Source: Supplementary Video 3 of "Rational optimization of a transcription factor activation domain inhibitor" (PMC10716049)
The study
The authors examine the disordered activation domain of the human androgen receptor, a hormone-activated transcription factor, testing what its aromatic residues do in vitro and in cells, and work on small molecules that target it.

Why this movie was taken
It compares normal receptor with tyrosine-to-serine mutants in live PC3 cells (a human prostate cancer line without its own receptor), transiently transfected. Grey signal is eGFP fused to full-length receptor. Four panels, left to right, labelled in the frames: WT; 8YtoS (the 8 activation-domain tyrosines nearest the DNA-binding domain changed to serine); 14YtoS (the other 14 changed); 22YtoS (all 22 changed). Cells were treated with 1 nM of the androgen DHT. Spinning disk confocal, 37 °C, one image every 15 s; printed clock runs from 0 to 3585 s. The paper does not say whether 0 s is exactly the moment of DHT addition. Scale bar 10 µm.

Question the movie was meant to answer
After hormone treatment, does the distribution of the receptor within the cell change over an hour, and does this depend on its tyrosines?

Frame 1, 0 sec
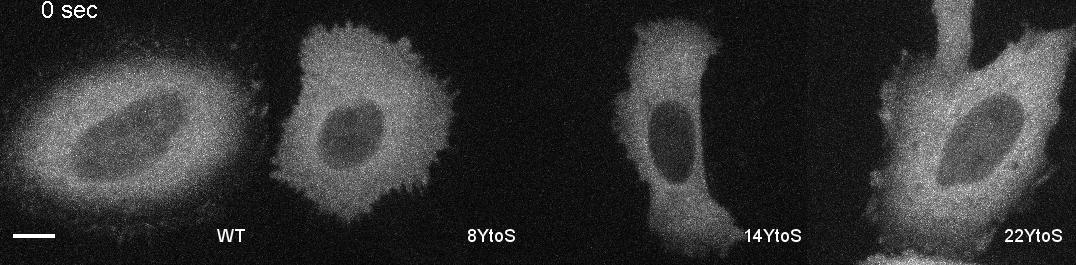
The androgen receptor in these four cells is still in its resting state, mostly cytoplasmic and diffuse. From other work, hormone-free receptor is held in the cytoplasm by Hsp90-based chaperone complexes that keep its ligand-binding domain ready for androgen. DHT binding reshapes that domain and exposes the nuclear localization signal around the DNA-binding domain and hinge, so importins carry the receptor through nuclear pores. Inside, it binds DNA, and its disordered activation domain recruits coactivators, often in bright clusters.

The tyrosine-to-serine changes spare the hormone-binding domain and the localization signal, but remove aromatic "stickers" thought to hold activation domains together in condensates. The experiment therefore asks whether these contacts matter for clustering alone or also for nuclear entry.

In WT and all three mutants, receptor-eGFP fills the cytoplasm while the nucleus stands out as a dimmer oval, so losing tyrosines has not upset resting retention. The nuclei are not empty, darkest in 14YtoS; that remainder could be a small nuclear pool or out-of-focus cytoplasm. The WT close-up shows no convincing clusters, its isolated specks being pixel noise. If DHT is already present, import has not yet visibly shifted the balance. Each genotype is one cell, so small differences may reflect expression level.

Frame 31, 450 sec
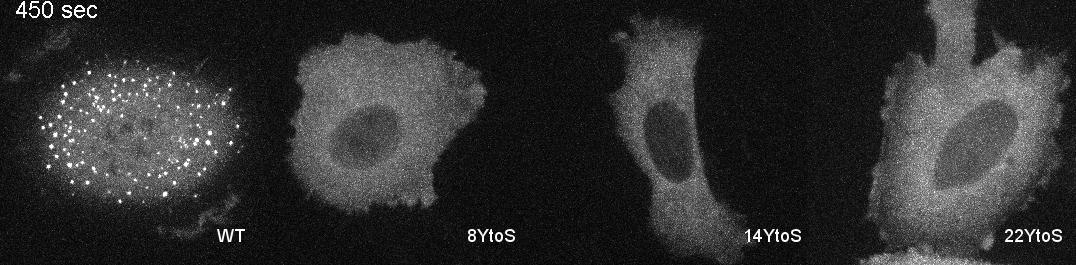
Hormone-activated WT receptor is now both entering the nucleus and condensing. Entry shows first: nuclear signal climbs from about 0.7 to 0.8 of the nearby cytoplasm by 150 s, before any cytoplasmic focus. One focus inside the nuclear outline is the earliest, at about 120 s, and stays put for over a minute; it could be a nuclear assembly or lie in cytoplasm just above or below the nucleus. From 180 s foci break out through the cytoplasm, dozens by 225 s and about 100 by 300 s. So abrupt an onset suggests a threshold: DHT probably frees receptor from chaperones, exposing surfaces that let it self-associate. Most foci are cytoplasmic, so they cannot be DNA-bound assemblies. They also brighten, consistent with recruitment from the diffuse pool or fusion, though no merger can be followed.

By 450 s the nucleus matches the diffuse cytoplasm, which has dimmed; the small dark patches inside are probably nucleoli.

All three mutants stay diffuse with dim nuclei while their edges keep remodelling. This suggests the tyrosines promote both condensation and import, though slower entry remains possible.

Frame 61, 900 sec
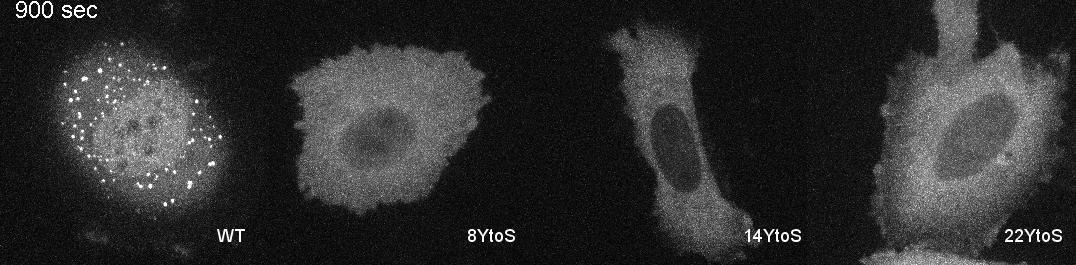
Import has now overtaken retention in the WT cell. Its nucleus, which had only matched the cytoplasm at 450 s, is slightly brighter by about 600 s and roughly one and a half times as bright at 900 s, with dark patches, probably nucleoli, excluding receptor. The rise is gradual, unlike the abrupt onset of foci, as expected if receptor passes steadily through nuclear pores and is retained inside, perhaps by chromatin binding. The nuclear receptor shows no convincing large clusters.

The cytoplasmic foci hold at about 100 until 600 s, then about a third are lost by 900 s. Import may be draining the dilute pool that sustains them, so some shrink or dissolve; the cell is also turning and changing shape, which could move foci out of the focal plane.

The mutants form no foci. Nuclear contrast softens slightly in 8YtoS and less in 22YtoS, hinting at slow import, while 14YtoS does not change. Condensation and rapid entry go together across these four cells, but not always: in the study's other WT movie, one cell fills its nucleus with only a few faint cytoplasmic specks. Visible foci are therefore not needed for fast import.

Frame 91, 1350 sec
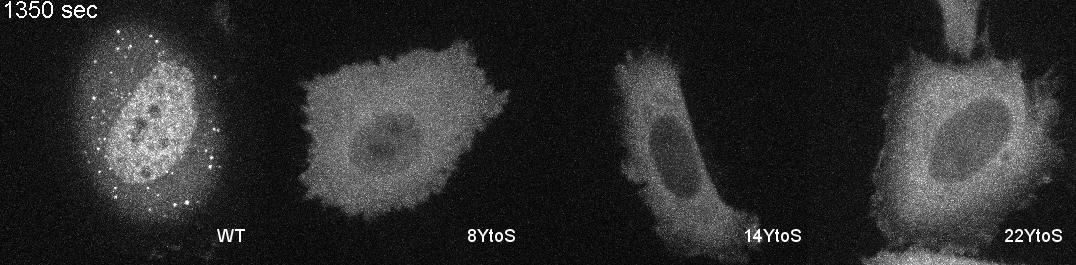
The WT cell is emptying its cytoplasmic condensates as its receptor moves into the nucleus. The foci fall from about 65 to 25 between 900 and 1350 s, while the diffuse cytoplasm dims slightly and the nucleus brightens steadily. Their loss on all sides of the nucleus favours dissolution over drift out of focus, although single foci cannot be followed. Condensates this large cannot pass intact through nuclear pores, so receptor probably leaves them as dissolved molecules that importins then carry inward. The study's movie of a receptor lacking its localization signal fits this: its nucleus stays dim and many foci last the whole hour. Import therefore seems to drain these stores, though degradation could contribute.

Nuclear receptor is now unevenly distributed around sharper dark gaps, probably nucleoli. The fine pattern recurs from image to image for about a minute, so it is more than noise; it could reflect chromatin binding or small clusters.

The mutants remain without foci. The 8YtoS nucleoplasm is still about a quarter dimmer than nearby cytoplasm, consistent with slow import; the 14YtoS nucleus has begun to gain receptor but, like 22YtoS, remains clearly darker than its cytoplasm.

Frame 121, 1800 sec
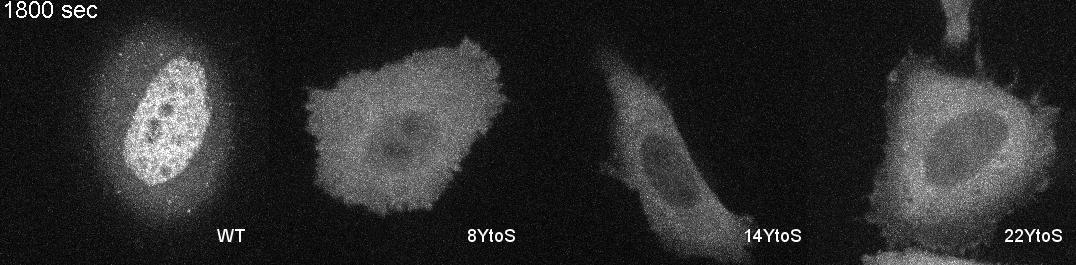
The WT cell has nearly finished dissolving its cytoplasmic condensates. Foci scattered around the nucleus at 1350 s become sparse and faint by about 1575 s, and only a few specks remain at 1800 s. The diffuse cytoplasm does not brighten as they vanish, while the nucleus keeps gaining receptor, so the released molecules are probably imported about as fast as they dissolve; degradation could still take a share. The receptor's nuclear texture stays grainy around stable gaps, probably nucleoli, consistent with chromatin binding or clusters too small to resolve here.

The 8YtoS nucleoplasm has climbed to about four-fifths of its nearby cytoplasm, around darker nucleolus-like patches, a ratio WT passed within about four minutes. Nuclear contrast also softens in 14YtoS, to about two-thirds, and only slightly in 22YtoS, though 14YtoS is elongating, which could alter its optical section. Tyrosine loss therefore appears to slow import rather than block it, and 8YtoS suggests that receptor can enter without first forming visible foci.

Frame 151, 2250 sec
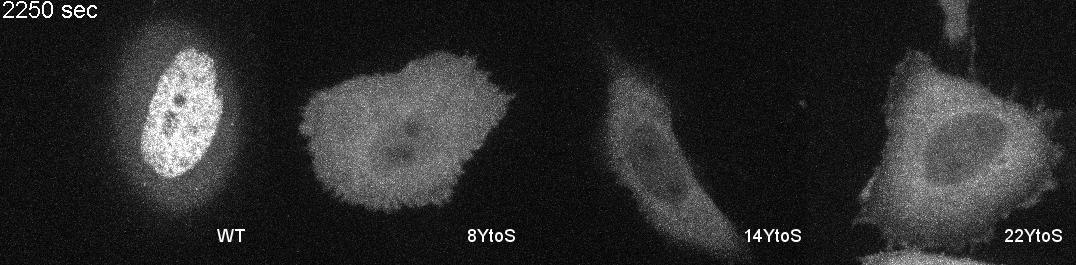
The WT cell keeps filling its nucleus although its condensates are almost spent. Nuclear signal rises by about another tenth while the diffuse cytoplasm dims slightly, and the last few cytoplasmic specks largely disappear by 2250 s. Further gain must therefore come mostly from the thin dilute pool, including receptor above and below this optical plane. Whether entry has slowed cannot be judged: the brightest nuclear regions now reach the display limit, which hides both clusters and part of the accumulation. Receptor still avoids the probable nucleoli.

The mutants now look graded. The 8YtoS nucleoplasm is within 10-15% of its nearby cytoplasm; in 14YtoS the nucleus is filling, to about four-fifths, around darker nucleolus-like patches; 22YtoS remains at about three-quarters and scarcely moves. Slower import with tyrosine loss could reflect missing aromatic contacts with transport partners, or lost phosphorylation sites: in other work, Src phosphorylation at Tyr-534 promotes nuclear localization, and losing Tyr-267 impairs androgen-induced entry [PMC4423977]. With one cell each, the ranking is tentative.

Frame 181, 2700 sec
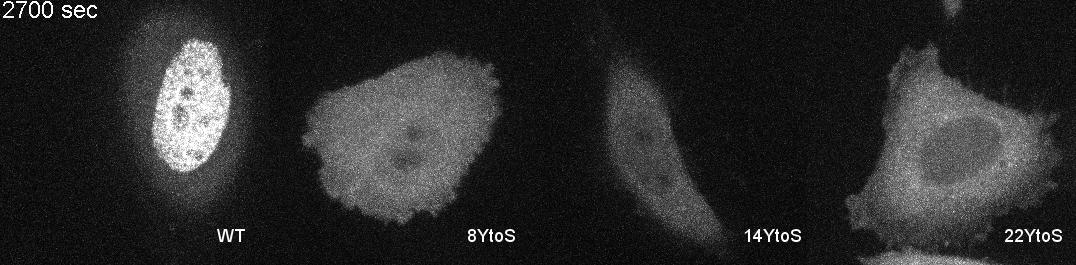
The WT cell is still concentrating receptor in its nucleus, which is now nearly four times as bright as the cytoplasm. The nuclear gain looks small, but about a quarter of the nucleus sits at the display limit, so the true rise is larger than it appears and no plateau can be claimed. The cytoplasm continues to dim and no foci return. Ongoing import can explain both changes, with bleaching or degradation possibly contributing to the cytoplasmic loss. The dark patches keep their arrangement as the nucleus slowly shifts, supporting their reading as nucleoli: stable compartments that largely exclude receptor while it occupies the surrounding chromatin-rich space.

The 8YtoS nucleoplasm now nearly blends into its cytoplasm, leaving two clear nucleolus-like patches. In 14YtoS nuclear signal rises as cytoplasmic signal falls, and the two become about equal by 2700 s, so it has overtaken 8YtoS; its narrowing shape could exaggerate the change. 22YtoS still has a distinctly dim nucleus. Receptor-eGFP is too large to diffuse readily through pores, so this filling probably needs active import. Without net nuclear enrichment, import may simply be slow, or nuclear retention weak; these images cannot separate the two.

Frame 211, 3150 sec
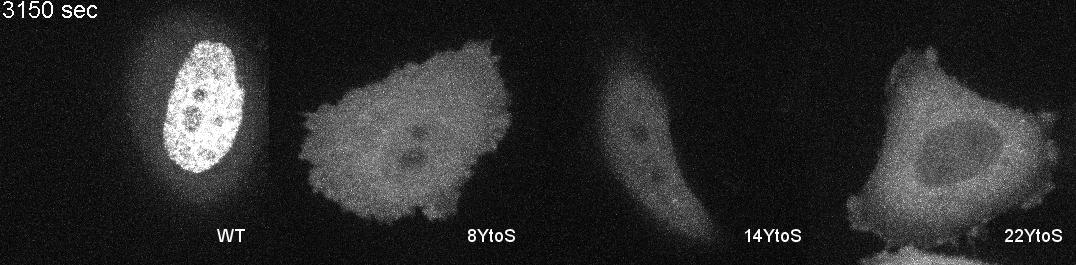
The WT cell still gains nuclear receptor slowly. Its nucleus brightens a little further despite being partly at the display limit, the surrounding cytoplasm thins slightly without foci, and the same nucleolus-like gaps persist, so entry probably still exceeds loss. The steady outline need not mean immobile receptor: in other work in PC3 cells, hormone-bound androgen receptor refills a bleached nuclear area with a half-time of about 8 s [PMC9398446].

The mutants diverge. In 14YtoS the nucleus rises slightly above its cytoplasm, the first net enrichment in any mutant, as the cytoplasm dims. Import explains the opposite changes best, though the cell is narrowing and partly leaving focus, which thins the cytoplasm seen beside the nucleus. The 8YtoS cell barely changes, its nucleoplasm just below the cytoplasm, and 22YtoS keeps a dim nucleus. These stalled ratios make weak nuclear retention, or import matched by export, plausible alongside slow entry.

One or two small bright specks appear in the 14YtoS cytoplasm from about 2760 s and persist, and 22YtoS shows one near its margin. They could be vesicles or small clusters, but nothing resembles the earlier WT burst.

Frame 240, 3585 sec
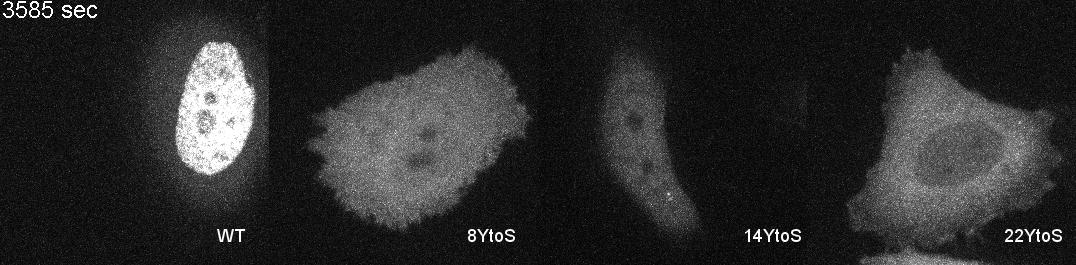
The WT cell ends the hour with its receptor strongly concentrated in the nucleus, at least four times as bright as its thin cytoplasm; no cytoplasmic foci return, and receptor still avoids the same nucleolus-like gaps. Nuclear signal is still creeping up, with about a third of the nucleus at the display limit, so a final steady state has not been shown and small nuclear clusters could be hidden.

The mutants differ. The 14YtoS nucleoplasm is now modestly brighter than its cytoplasm, helped perhaps by the cell's narrowing, while 8YtoS sits near parity as its edge keeps remodelling. The 22YtoS nucleus remains about a quarter dimmer than its cytoplasm. The few small specks in 14YtoS and the one in 22YtoS persist for minutes; they could be vesicles, aggregates or small condensates, but do not multiply as the WT foci did.

Over the hour, then, tyrosine loss accompanies both missing foci and slow, weak nuclear accumulation. Shared aromatic contacts could support both processes, but altered folding, phosphorylation or hormone response could too. Because WT gained most nuclear receptor as its foci dissolved, the visible condensates look more like a transient stage than the final active state.

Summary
Without androgen, chaperones hold the receptor in the cytoplasm, as known from other work. DHT binding exposes its localization signal, importins carry it inward, and it binds chromatin. At 0 s all four cells show cytoplasmic, diffuse receptor and dimmer nuclei. In WT, nuclear signal is already rising by 150 s, and from 180 s receptor condenses abruptly into about 100 mainly cytoplasmic foci by 300 s. The nucleus matches the cytoplasm by about 450 s and exceeds it from about 600 s. The foci thin out from about 700 s and are nearly gone by 1800 s as the nucleus brightens, so they probably release receptor for import. The WT nucleus ends at least four times brighter than the cytoplasm and still slowly rising, though display saturation hides the true level.

The mutants never produce such a burst, only a few late specks in 14YtoS and 22YtoS. The 8YtoS nucleoplasm is about four-fifths of the nearby cytoplasm at 1800 s and only approaches parity by the end; 14YtoS starts lowest, reaches parity by about 2700 s and ends modestly enriched; the 22YtoS nucleus remains dimmer throughout. Tyrosine loss thus accompanies weak nuclear accumulation, through slower import, poorer retention or both.

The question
Yes: WT receptor moves from cytoplasm to nucleus within the hour, passing through transient cytoplasmic foci, and the mutants do not match this. The 0, 900, 1800 and 2700 s frames show the WT shift; 1800, 2700 and 3585 s show 8YtoS nearing parity, 14YtoS slightly passing it and 22YtoS still partly excluded. The movie answers the redistribution part clearly for these cells, but the tyrosine dependence only partly. Each genotype is one transiently transfected cell, expression may differ, no hormone-free control is shown, and the time of DHT addition is uncertain. The 14YtoS cell also narrows and drifts in focus, so its late ratio is less secure. The movie cannot show whether lost condensation causes poor nuclear accumulation.

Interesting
1. WT foci form before most nuclear accumulation and dissolve during it. In the study's movie of a receptor without its localization signal, many foci last the hour, so import seems to drain them; in its other WT movie one cell fills its nucleus almost without foci, so they are not required for entry. They could be stores or by-products of high expression. Photoconverting receptor in foci would trace its fate, and endogenous-level tagging would test the expression effect. The earliest WT focus, at about 120 s, lies inside the nuclear outline; a z-stack would show whether it is truly nuclear.

2. Receptor avoids nucleolus-like patches in all four cells, most faintly in 22YtoS, even where nucleoplasm does not exceed cytoplasm. Exclusion may therefore not require the full tyrosine set. I am fairly confident of the pattern, less of the patches' identity. A fibrillarin or nucleophosmin marker would settle that; photobleaching recovery could compare chromatin binding between genotypes.

3. The WT cell's visible footprint shrinks by about a quarter between 0 and 900 s, while 8YtoS and 22YtoS stay spread. This could be hormone-linked contraction, unrelated migration, or cytoplasmic dimming and focus change. A WT cell in the other movie stays spread over the same period while responding, which weakens a strict hormone link. Confidence is low. Membrane-labelled z-stacks of many cells, with and without DHT, would distinguish them.

